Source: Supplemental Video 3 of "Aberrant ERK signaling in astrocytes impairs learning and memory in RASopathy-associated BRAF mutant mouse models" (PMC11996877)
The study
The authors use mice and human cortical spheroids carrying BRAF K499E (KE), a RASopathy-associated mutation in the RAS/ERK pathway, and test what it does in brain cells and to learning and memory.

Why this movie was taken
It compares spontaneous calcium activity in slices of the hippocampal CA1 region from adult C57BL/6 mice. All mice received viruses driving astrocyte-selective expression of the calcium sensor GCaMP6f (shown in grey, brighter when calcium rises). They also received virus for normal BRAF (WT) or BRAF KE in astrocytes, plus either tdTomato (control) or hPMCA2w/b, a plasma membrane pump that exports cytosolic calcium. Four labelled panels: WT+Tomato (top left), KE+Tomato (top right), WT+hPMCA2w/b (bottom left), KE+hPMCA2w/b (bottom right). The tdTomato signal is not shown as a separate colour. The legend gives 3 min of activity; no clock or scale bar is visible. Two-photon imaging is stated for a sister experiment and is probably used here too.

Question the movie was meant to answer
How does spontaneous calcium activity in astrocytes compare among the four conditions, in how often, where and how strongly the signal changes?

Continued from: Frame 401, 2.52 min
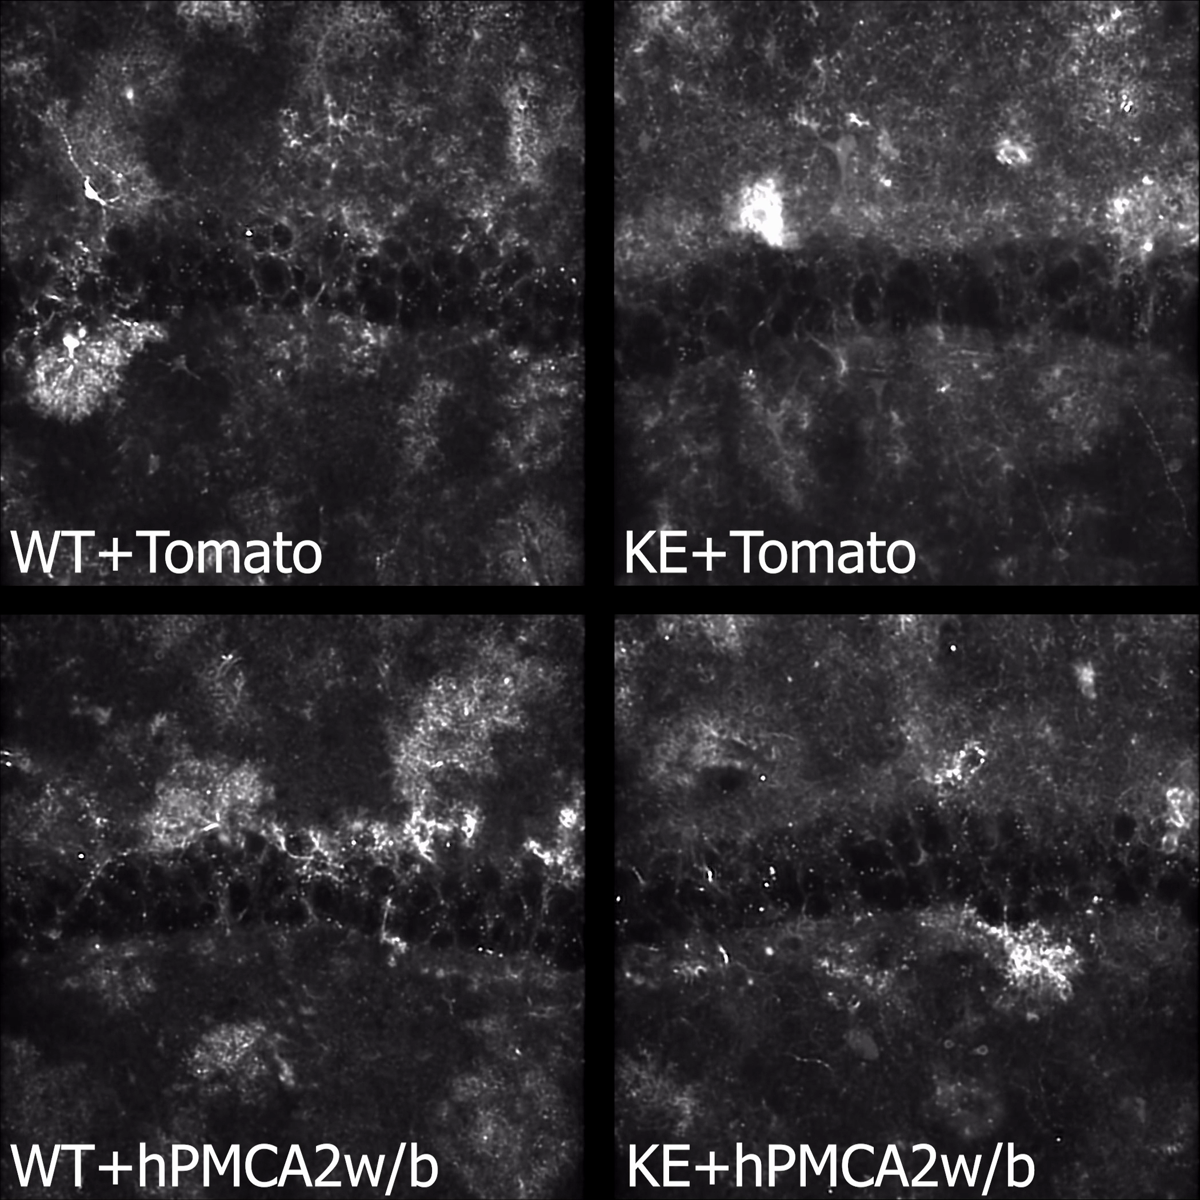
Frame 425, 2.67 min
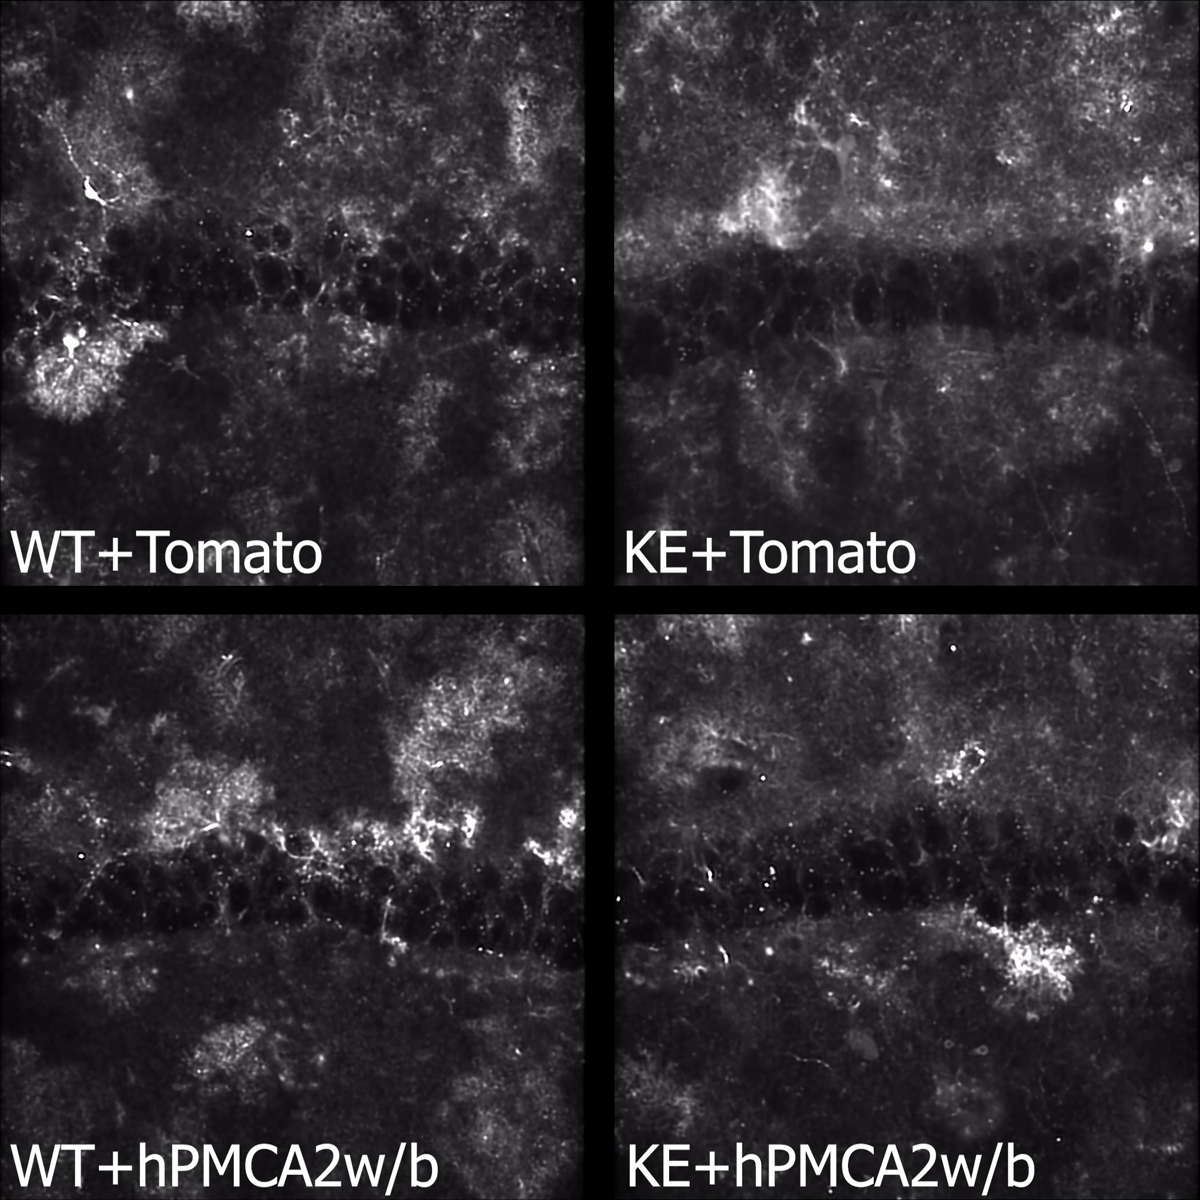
The large KE+Tomato domain moves from recruitment into clearance. Its lobed centre stays intense for about seven seconds while signal reaches branches at its flanks, then fades, leaving a broader, branched territory. Release probably declines in the core, perhaps as high calcium closes IP3 receptors and stores run down, so extrusion and reuptake prevail. The flanking branches, recruited later, would clear later.

The ring deeper in the neuropil also fades, so it was a transient calcium rise rather than a stably labelled endfoot. Between it and the large domain, a curved process brightens late, while the compact spot at the cluster's layer-side edge stays bright with little change. Clearance and new release thus run side by side at separate sites.

In KE+hPMCA2w/b, the small neuropil patch loses most of its added signal over about nine seconds, while a branch beside the cell layer switches on and roughly doubles in brightness. Neither spreads like the large KE+Tomato event, which fits pump-limited signalling but does not prove it. In WT+hPMCA2w/b, the active processes fade as a small neighbouring spot rises. WT+Tomato shows no clear new event.

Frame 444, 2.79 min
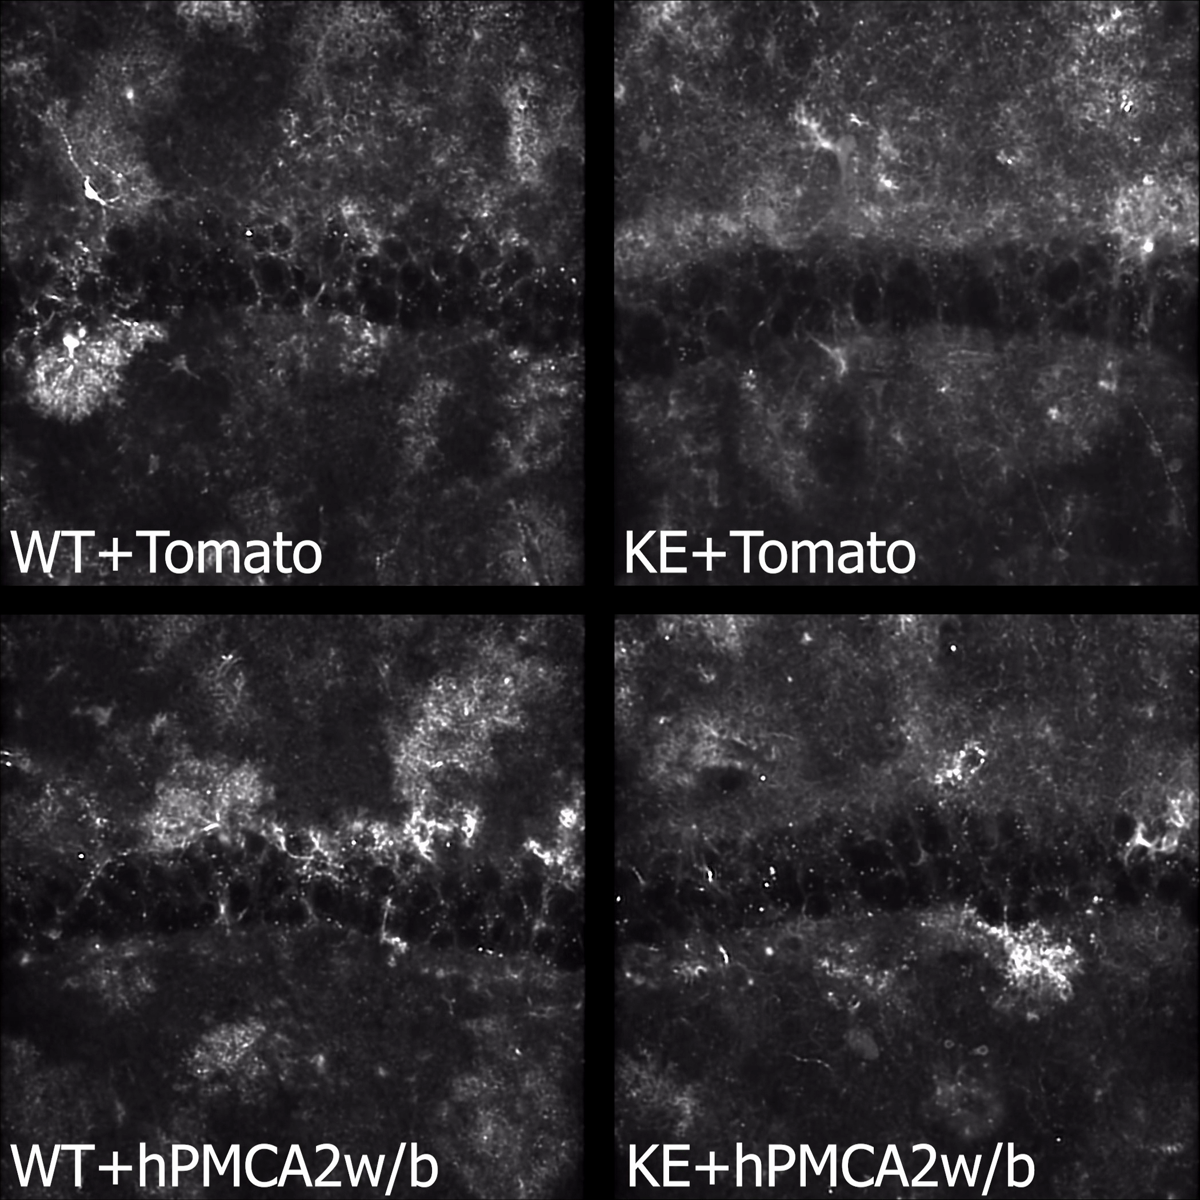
The large KE+Tomato domain finishes clearing: its lobed arbor sinks close to the surrounding neuropil, mostly within about four seconds, leaving only faint, diffuse signal along the border. The whole event, from its sharp rise, lasted a little over twenty seconds. Release has probably stopped, letting extrusion and reuptake empty the arbor. KE astrocytes can therefore still lower calcium after a large event, although this does not show that they clear it at a normal rate.

Deeper in the neuropil, the neighbouring branched process strengthens into a short, thick segment and stays high. It may have received calcium or IP3 from the clearing domain or fired independently. Beyond the far border, two small sites brighten midway and persist, while the compact spot at the cluster's edge holds.

In KE+hPMCA2w/b, the branch beside the cell layer brightens further and extends among the nearest cell bodies, now the strongest event in that panel, so focal events persist despite the pump. In WT+hPMCA2w/b, the small spot beside the bushy territory peaks. In WT+Tomato, processes at the layer's edge brighten slowly.

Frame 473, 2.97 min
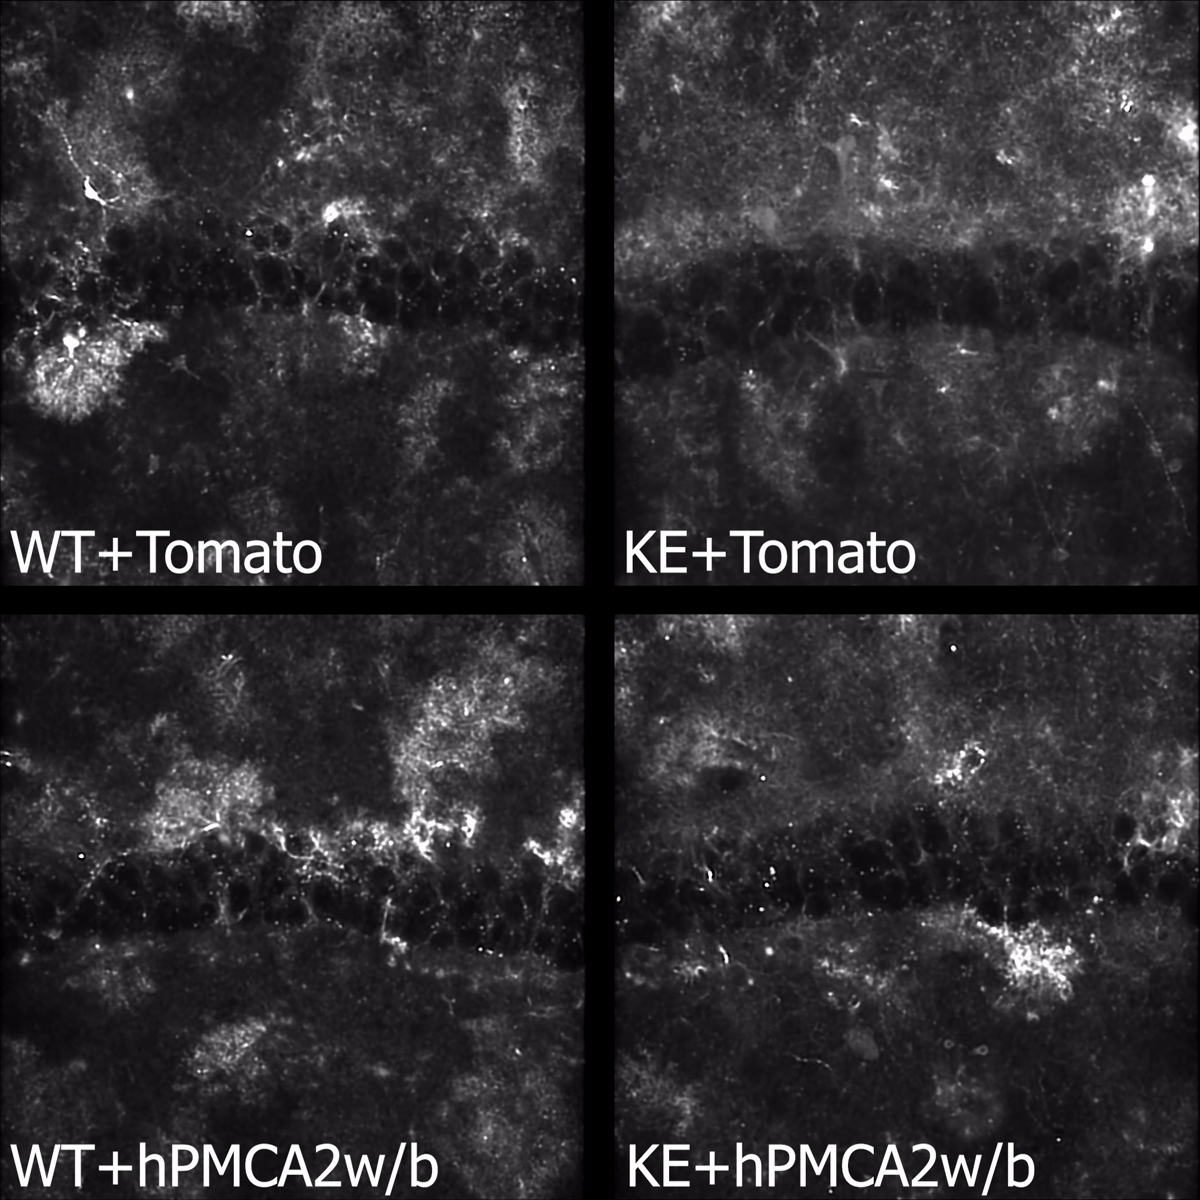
The KE+Tomato cluster is firing again, this time from inside its own arbor. A compact site on the cluster's neuropil side brightens, with its sharpest step within about two seconds, while the layer-side spot is still bright. Several seconds later the branch between them brightens, leaving a nearly continuous chain. Calcium or IP3 may be filling the connecting branch, though release sites there could be igniting separately. The strongest rise comes from a patch just deeper in the neuropil beside the cluster, which had fired twice before and now roughly triples in brightness. The thick neuropil segment clears over about eight seconds.

WT+Tomato produces its clearest event yet. Neuropil spots and a branched arbor at the layer's edge brighten first, then a compact soma-like body beside that arbor lights in the last few seconds. This is the order reported for calcium travelling from processes to soma in CA1 astrocytes [PMC11089000], though one event cannot establish spread. Normal astrocytes can therefore generate strong rises, so KE differs here mainly in frequency and number of sites.

In KE+hPMCA2w/b, the branch beside the layer fades partly while a small loop just deeper in the neuropil brightens midway. WT+hPMCA2w/b shows no clear large event. The three minutes fit pump-limited signalling, but one field per condition cannot prove it.

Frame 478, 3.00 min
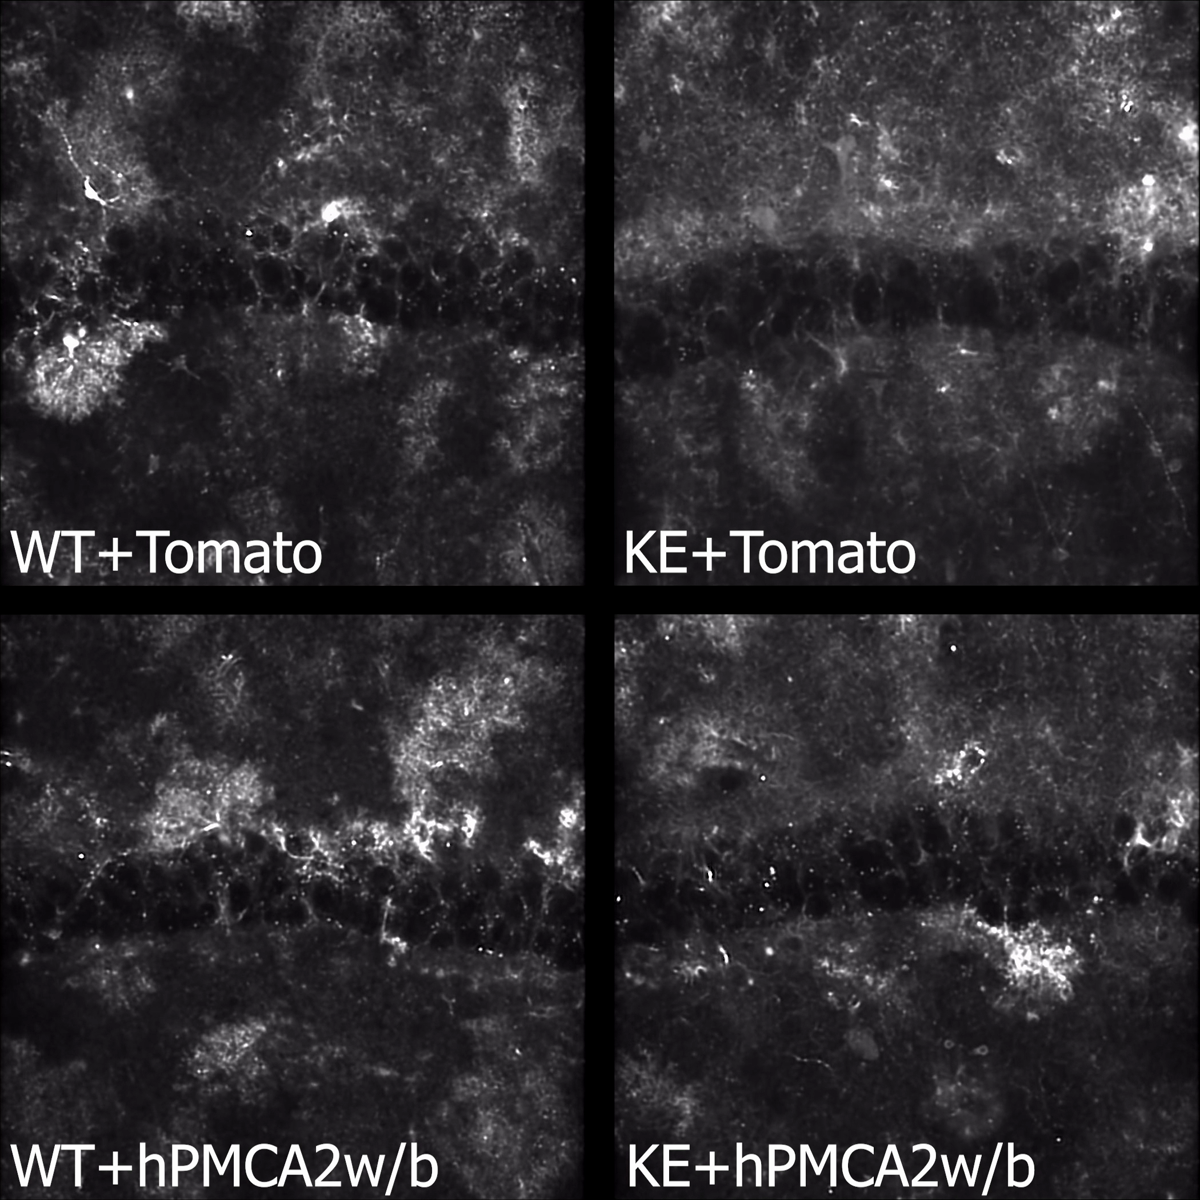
The KE+Tomato cluster is already clearing the chain it had just completed. Over these two seconds every part weakens: the layer-side spot most, the compact site on the neuropil side less, and the connecting branch least. The strong patch deeper in the neuropil falls too. Extrusion and reuptake probably now exceed release across the cluster and its neighbour. Unequal release durations would give the same pattern.

In WT+Tomato, calcium is still rising in the soma-like body at the layer's edge, by about a third in two seconds. A thin process on its far side brightens with it, while the arbor that lit first fades. The event thus appears to pass from arbor through soma into another process, although the recording ends before clearance, so its duration cannot be compared with the KE events.

In KE+hPMCA2w/b, a short branch at the layer's edge appears modestly brighter, while WT+hPMCA2w/b remains steady. Overall, KE+Tomato fires most often and at the most sites, and the KE pump panel shows fewer, smaller events. That fits pump-limited signalling, although expression level, slice state and one field per condition leave other explanations open.

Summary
CA1 astrocytes signal by letting cytosolic calcium rise in small compartments and then pumping it out or returning it to stores; GCaMP6f reports both phases. In KE+Tomato, sites fire and clear throughout the three minutes. A cluster at the border of the pyramidal layer fires repeatedly: process before core in the first event (0.17 min), core side first at 2.06 min, and with no clear order at 1.19 and 2.43 min. Branches also fire on both sides of the layer and among the neuronal cell bodies. The largest event ignites near 2.43 min, spreads through a lobed domain and clears by 2.79 min. WT+Tomato has small local events throughout, including a long one from about 1.19 min, and a soma-like body lights near 2.97 min after its neighbouring arbor. KE+hPMCA2w/b produces isolated events from 0.62 min on, the strongest near 2.79 min. WT+hPMCA2w/b has a few small ones (0.47, 1.38, 2.52 min). Likely sources are IP3-receptor release and membrane influx. In other work, losing IP3-receptor 2 removes only part of microdomain activity, and mitochondria can also contribute [PMC8216559]. The movie does not identify the source.

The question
The movie answers this largely for these four fields. With one absolute brightness threshold, KE+Tomato has 65 local rises, against 15 in WT+Tomato, 13 in KE+hPMCA2w/b and 8 in WT+hPMCA2w/b; large ones number 23, 3, 1 and 0. With a threshold relative to each site's own baseline the gap narrows (84, 33, 26 and 35), but KE+Tomato still leads. Its events occur in processes, possible somata and neuropil. WT events are mostly small, but the last is as bright as many KE events (3.00 min), so strength separates the genotypes less clearly than number and size. The pump brings the KE field close to the WT level without silencing it, as expected if extrusion damps signalling. Its effect in WT is unclear, since the two WT fields differ in absolute but not relative counts. Fields vary: in the companion saline movie, single WT and KE fields gave similar counts. One field per condition and unknown sensor expression prevent a statistical comparison.

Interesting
First, process and core led in turn in the KE cluster, while arbor preceded soma in WT (2.97 min), as described for CA1 in behaving mice [PMC11089000]. The compartments may excite each other or fire separately. Confidence is moderate for the order, low for the cause. Fast volumetric imaging with IP3-receptor 2 knockout or local IP3 uncaging would test this.

Second, active branches formed transient rings in WT (1.71 min) and KE (2.52 min), and neuropil beside a stable ring in KE+hPMCA2w/b fired twice (1.56, 2.26 min). They may wrap a capillary or a neuronal cell body; confidence is low. A vessel dye with aquaporin-4 and neuronal staining could identify the enclosed structure, and vessel diameter measured in vivo would test function.

Third, bright territories in the pump panels behaved differently. The large ones lost only about a tenth of their signal in three minutes, perhaps by bleaching. One small bushy territory in KE+hPMCA2w/b, far from the layer, peaked near 0.35 min and lost most of its signal by about 2.5 min. The steady ones could hold more sensor or have raised resting calcium, while the falling one was probably a slow calcium decline or a shift out of focus. A ratiometric or lifetime calcium sensor, followed by calcium chelation, would distinguish these, and staining for hPMCA2w/b would show whether these cells express the pump.

